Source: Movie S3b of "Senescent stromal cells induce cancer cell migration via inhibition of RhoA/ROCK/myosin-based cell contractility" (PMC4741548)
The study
The authors expose T47D human breast cancer cells in culture to medium conditioned by senescent human fibroblasts (Sen CM) or to fresh serum-free medium (FM), with or without drugs acting on microtubules, actin or Rho signalling, and examine cell shape, cytoskeleton, forces and movement.

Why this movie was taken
Movie S3 compares a typical T47D cell under Sen CM, FM, Sen CM plus nocodazole (depolymerises microtubules) and Sen CM plus taxol (stabilises them). This clip is probably the FM condition; Sen CM plus nocodazole cannot be excluded. It is a single panel in grey-scale phase contrast, with no fluorescent marker. The methods for cell tracking give a 10x objective, one image every 15 min for 36 h, and 24 h in the test medium before filming. The printed clock runs from 00:00 to 36:00 h. No scale bar is visible in the supplied frames.

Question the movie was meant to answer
What do the shape and position of a single T47D cell do over 36 h in this condition?

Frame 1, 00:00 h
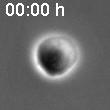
The system is a single T47D cell, a weakly motile, epithelial-type breast cancer cell that normally lives attached to neighbours but here has only the culture surface to hold. Its shape reflects a balance: actin polymerisation and adhesions spread the membrane, while the actomyosin cortex, driven by Rho and ROCK, pulls the cell toward a sphere. Microtubules help to set that balance, partly by holding the Rho activator GEF-H1 inactive; in another breast cancer line, depolymerising them with nocodazole releases it, activates RhoA and rounds the cells (PMC7399486). The movie asks whether the cell elongates and travels, or stays compact, very probably in fresh serum-free medium.

After a nominal 24 h in the test medium, the cell is compact, with no visible protrusion or tail and so no clear front or rear. The strong phase halo shows that it stands tall rather than spread flat. One side of the cell is much darker and the halo is weak on the opposite side, but this is probably mostly optical shading and not an off-centre nucleus: in the study's fresh-medium overview movie, the rounded cells across a field are darkened on one common side. The dark side serves below as a landmark. Cortical tension probably outweighs adhesion, but a single frame cannot separate this from poor attachment or mitotic rounding. Persistence over many hours would argue against mitosis.

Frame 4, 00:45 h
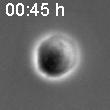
The cell begins to settle outward onto the substrate while it reshapes its edge. In 45 min its outline area grows by a few per cent, as the margin along the lower-contrast end of the dark side and the flank next to it creeps outward, and the halo fades slightly, as expected if the cell is lowering its rim. Weak new adhesion with a little actin-driven spreading would do this, although a small focus change could add to the fading.

Within that growth the cortex redistributes its tension. The blunt corner on the dark side rounds off, mostly in the first 15 min, while the adjoining flank straightens, also beginning within the first 15 min. Local actomyosin pull, or the release of a small attachment, would explain these; phase contrast cannot distinguish them. No distinct lamellipodium appears and the cell as a whole hardly shifts. No division is seen, although 45 min is too short to exclude mitotic rounding.

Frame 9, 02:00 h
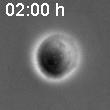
The cell keeps spreading slowly as a rounded mound: by 02:00 its outline area is roughly a tenth larger than at the start and the halo has lost about a fifth of its excess brightness, which fits a lower, less steep edge. Adhesion and actin polymerisation probably gain a little on cortical tension. The growth is uneven, mainly on the side between the dark and weak-halo regions, and it carries no distinct lamellipodium.

The cortex meanwhile releases one local imbalance. The flattened flank on the dark side stays straight, with a fairly sharp shoulder, until 01:30 and then bows outward within a single 15 min interval. So quick a release after an hour of stability suggests that a small attachment gave way or a patch of actomyosin tension collapsed. A second flat stretch, on the flank that leads from the dark side toward the weak-halo side, persists. The cell's centre hardly moves and no cleavage appears. Two hours without division makes ordinary mitotic rounding less likely, although a delayed mitosis remains possible.

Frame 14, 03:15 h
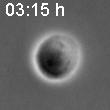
The cell goes on settling, but more slowly, while its cortex smooths out. Its outline gains only a few per cent in area over this interval, and the halo fades a little further. The spreading is probably meeting rising resistance from cortical tension, or running out of adhesion, since the cell stays a compact mound and sends out no lamellipodium.

The flat stretch on the flank toward the weak-halo side remains recognisable until 03:00, by which time other parts of the margin are also straighter and the outline is faintly polygonal. Within the next 15 min most of this relaxes to a nearly smooth curve, with only a short, shallow flat left on that flank. Flattening at several places without net travel fits local actomyosin pull, or a few small attachments, briefly holding the edge before tension evens out. Granules become easier to see through the paler cytoplasm as the cell lowers, though focus could contribute. The cell does not divide, which weakens ordinary mitotic rounding further.

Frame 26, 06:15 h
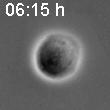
The cell continues its slow, low spreading over another three hours, now mainly toward the weak-halo side, where the margin creeps outward. The outline area rises by roughly another 1-5% and the halo and the pale cytoplasm both dim, so the cell is probably thinner than at the start. Its contents look grainier in keeping with this, although focus could contribute.

At the same time the cortex pulls the near-circular outline into flat stretches and corners. The flank running from the dark side toward the weak-halo side begins to straighten by about 03:45 and by 05:45 meets the weak-halo margin at a distinct corner, softer but still present at 06:15. By then the flank across the cell from it has also straightened. A few weak attachments probably pin the edge while actomyosin pulls between them, although uneven cortical tension alone could do this. Neither corner grows into a sustained protrusion. A small dark granule in the pale cytoplasm keeps its place, so the cell is not rolling much. Six hours without cleavage makes normal mitosis very unlikely, and the absence of obvious blebbing or fragmentation gives no sign of apoptosis.

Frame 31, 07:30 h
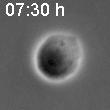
The cell pushes its weak-halo margin outward and draws it into a new corner. This margin has crept about 4 px of a cell roughly 50 px wide, some 8% of the diameter, since the start, and the advance is quickest between about 05:00 and 08:00. The margin is still rather smoothly curved at 06:45; by 07:15 to 07:30 two flattened stretches meet there at a distinct angle, on the side with the faintest halo. A local actin-driven push that finds a small attachment, with cortical actomyosin pulling on either side, would explain this; a shallow membrane bulge could look the same. The step is too small and blunt to be called a lamellipodium.

The older straight flank and its corner persist, which favours semi-stable anchoring or tension there over rapid fluctuation, and the opposite margin on the dark side draws in slightly. The cell's centre has therefore shifted a little toward the weak-halo side. The small dark granule in the paler cytoplasm stays put, so the contents are not visibly streaming. No cleavage occurs.

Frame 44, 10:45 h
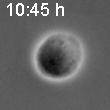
The cell reaches its broadest extent of the movie so far and then stops growing. Its outline area levels off from about 08:00, some 13 to 30% above the start depending on where the fuzzy edge is drawn, and the halo settles about a third weaker. Adhesion and actin-driven spreading have probably come into balance with cortical tension, well short of a flat, spread cell.

The weak-halo corner sharpens until about 08:15, stays blunted but recognisable through 09:45, and by 10:45 has become a broad curve. The margin nonetheless keeps the ground it gained, so what relaxes is the local angle and not the bulge. Loss of a pinning point, or evening-out of actomyosin tension, would produce this. The straight flank between the dark and weak-halo sides persists, so tension or anchoring there is longer-lived. Several dark granules lie in the paler cytoplasm, and the one seen earlier moves only slightly. After nearly 11 h the cell has neither travelled nor divided.

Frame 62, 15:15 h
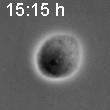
The cell stops spreading outward and begins, very slightly, to draw its outline back in, losing a few per cent of its area by 15:15 while the halo stays weak. Cortical tension is probably starting to outweigh adhesion again, though the change is small.

One site of deformation also eases as another returns. The straight flank beside the dark side, held for about nine hours, slowly bows out, mainly between about 12:15 and 14:30, but it remains flatter than the rest of the outline. The weak-halo margin, which had kept its bulge, becomes more angular again, with a blunt corner clear by 14:30 and still present at 15:15. Easing of long-lived tension or anchoring on one side, with a weak attachment or local cortical pull on the other, would explain this, but the two changes need not be linked. The weak-halo region is a recurring, favoured site of deformation, though it does not extend into a further protrusion.

Small bright granules become distinct near the cell centre, perhaps vesicles, though focus could contribute. The dark granule in the paler cytoplasm has moved only a few pixels over many hours, which argues against much rolling. There is no travel or cleavage by 15:15.

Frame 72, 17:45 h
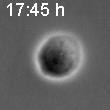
The cell slowly contracts its footprint while its cortex is again deformed near the dark side. The outline loses about another 4% of its area as the dark-side margins draw in, and no margin advances to compensate, so this looks like modest retraction under cortical tension and not travel.

The flank running from the dark side to the weak-halo side, which had bowed outward by 14:30, begins to straighten by 15:45 and is clearly flat at 17:15 and 17:45. By the end, the adjoining dark-side margin has flattened too, and the two meet at a blunt corner. Meanwhile the weak-halo corner, still visible at 16:30, rounds off. The earlier bowing of this flank was therefore a reversible relaxation, not a lasting loss of tension or anchoring. Actomyosin tension probably rises and falls at a few favoured sites, perhaps where weak adhesions pin the edge. The dark granule in the paler cytoplasm is still near its old place at 16:30, so large rolling of the cell is an unlikely cause. No protrusion or cleavage appears.

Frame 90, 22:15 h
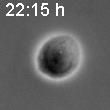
The cell keeps its size nearly constant but forms corners at two sites. By about 19:00 the weak-halo margin has a new corner, nearer the long straight flank than the earlier ones, and it remains through 22:15. The blunt corner on the dark side softens into a broad curve by about 19:15, then sharpens again from about 21:00 as a short dark-side stretch flattens. Both sites are now angular together, so they do not simply alternate. A few places of weak adhesion or uneven actomyosin tension would explain their return; neither corner advances.

Inside, the dark region becomes patchier from about 20:45, and a paler, grainy strip appears between its darkest part and the nearby margin. Organelles or vesicles are probably rearranging slowly there, though focus could add to the effect. A bright granule stands out near the cell centre at 22:15. After 22 h there is no travel, elongation, cleavage or obvious blebbing, and the earlier limited spreading has not resumed.

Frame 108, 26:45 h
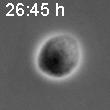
The cell draws in a little further, losing about 3% of its area, while holding several deformed sites at once. The dark-side margin that began to flatten by 22:15 becomes a distinct straight stretch by 23:00, with a blunt corner at its end, and is still recognisable at 26:45. Part of the flank running toward the weak-halo side is also straight, and the weak-halo margin stays angular. Local actomyosin tension or weak attachments could each set their own pace, and the slow loss of area suggests that tension has a small lasting advantage over adhesion.

Inside, bright granules, probably vesicles or lipid droplets, are clear against that flat margin at 23:45 and 24:30 and lost by 25:15, having moved or left focus. The dark region looks more continuous by 26:45, and the paler strip near its edge has largely filled in, suggesting that the earlier patchiness was reversible organelle rearrangement or focus. No protrusion, cleavage or obvious blebbing appears.

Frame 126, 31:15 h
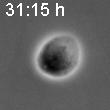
The cell keeps its cortex under uneven tension and its outline shrinks by another few per cent. It is now about an eighth smaller than at its broadest, near 10 h, yet its halo has not brightened again, so it retracts a little at the edge without clearly standing up into a taller sphere. The flank running from the dark side to the weak-halo side remains rather straight and meets the dark-side margin at a blunt corner, clearest from about 29:00 to 30:30. That margin is gently curved near 27:00, flattest around 29:15 and rounder again by 31:15, so this site cycles. Locally varying actomyosin pull, or weak attachments that hold and release, would explain this.

Inside, a bright granule, probably a vesicle or lipid droplet, shows in the pale cytoplasm from about 27:00 to 28:00, clearest at 27:45. Another appears near the dark-side margin by 30:30 and is still there at 31:15. The dark region gains a small projection toward the paler cytoplasm, clear by 30:30 and 31:15. Organelles are probably regrouping, although focus could contribute. The cell still neither travels nor divides.

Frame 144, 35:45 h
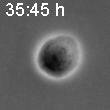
The cell ends its slow retraction and holds a stable size while its cortex deforms again near the dark side. That margin, with a gently curved end at 31:15, is straight by 35:00 and meets the neighbouring flank at a blunt corner, which is slightly softer but still visible at 35:45. On the flank toward the weak-halo side, the flat stretch shifts nearer the weak-halo margin between about 32:15 and 35:45. Actomyosin tension or weak attachments at these recurring sites probably explain this.

The bright granule stays near the dark-side margin until about 32:45. Around 33:00 to 33:30 several granules lie along another part of the edge, and they are indistinct by the end, so vesicles may be moving or passing through focus.

Over nearly 36 h the cell first spreads slightly and then gives back part of that gain, ending with a weaker halo than it began with. It never builds a front and rear, elongates or divides. So long a rounded state makes simple mitotic arrest unlikely.

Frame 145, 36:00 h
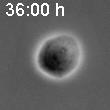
The cell's cortex stays angular at the very end, with no change in these last 15 min beyond its usual small fluctuation. The dark-side corner between two straight stretches is slightly sharper than at 35:45, about as it was at 35:00. On the flank leading toward the weak-halo side, a blunt corner and flat stretch also stand out, but a similar pattern was already present at 35:30. These are better read as continuing local tension or weak attachment at favoured sites than as a new contraction. A small granule at the edge of the dark region becomes clearer, perhaps only through focus.

Over 36 h this cell remains rounded and essentially stationary. It spreads slightly in the first eight to ten hours and later draws back, so its adhesion and actin activity never become directed protrusion. In the study's companion movie listed as fresh medium plus the Rho inhibitor CT04, the cell is elongated and tailed. That fits Rho-driven contractility helping to keep cells compact in fresh medium, although this movie reports no molecule.

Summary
This T47D cell stays rounded because inward actomyosin tension probably outweighs adhesion and actin-driven spreading. In another breast cancer line, microtubules limit this tension by holding GEF-H1 inactive (PMC7399486), but no frame here shows molecules or forces. The cell starts compact, with a strong halo. Over the first 8 to 10 h it settles outward a little: its outline area grows by about 13 to 30%, depending on where the fuzzy edge is drawn, the halo loses about a third of its excess brightness, and the weak-halo margin creeps out by some 8% of the cell diameter. From about 11 h the outline shrinks again, by an eighth or so up to 31 h, and then holds. The halo stays weak.

Throughout, the cortex flattens and relaxes at a few recurring sites. A dark-side flank straight in the first 90 min bows out within 15 min by 01:45. Another flank is straight for about nine hours and eases between 12:15 and 14:30. The weak-halo margin forms corners around 07:30 and 14:30 and again from about 19:00. The dark-side margin straightens around 23:00 and 29:00, and again by 35:00. Local tension or weak attachments probably cause these changes. None becomes a sustained protrusion. Small granules appear, shift or leave focus. The cell does not divide or visibly bleb.

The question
The cell stays round and essentially in place for 36 h. Its centre shifts by about 7% of its diameter, almost all in the first 10 h, toward the weak-halo side; slight stage drift cannot be excluded. It shows no elongation or lasting lamellipodium, only the slight early spreading and later retraction.

For this cell the movie answers the question clearly. It answers only partly what the condition does, because there is one cell. The order of the supplementary files makes fresh medium very probable, and the companion movies agree. In the fresh-medium overview, several cells are similarly rounded and stationary, although two spread into broad discs. The clip listed as Sen CM plus nocodazole shows a flatter, more angular cell with visible nucleoli and dark points at its rim. The Sen CM cell is elongated, tailed and mobile. Without a scale bar, displacement cannot be given in micrometres.

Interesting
1. The cell spreads slightly, stops and partly retracts. Adhesion may first gain on cortical tension and then lose. I am fairly sure of the size change, since several edge definitions and opposite margins agree, but less sure of its amount, because the dimming halo and focus affect the edge. In the companion movie listed as fresh medium plus the Rho inhibitor CT04, the cell is elongated, so Rho-driven contractility may be what limits spreading. Adding the inhibitor during filming, with traction force imaging, would test this.

2. The cell deforms repeatedly at the same few sites. Weak, long-lived adhesions or local myosin-rich cortex could mark them. I am fairly sure of the recurrence but unsure of the cause. One small dark granule stays within a tenth of the diameter of its place from 02:00 to about 16:30, which argues against large rolling in that period. Imaging paxillin and myosin light chain, with interference reflection for contact, would test this.

3. The cell's constant dark side is probably not an off-centre nucleus. It keeps one direction for 36 h, and the rounded cells across the fresh-medium overview field are all shaded on one common side, so tilted phase illumination probably makes most of it. Confidence is fairly high. Nuclear and centrosome labels, or rotating the dish, would show where the nucleus lies and whether the cell has any polarity.

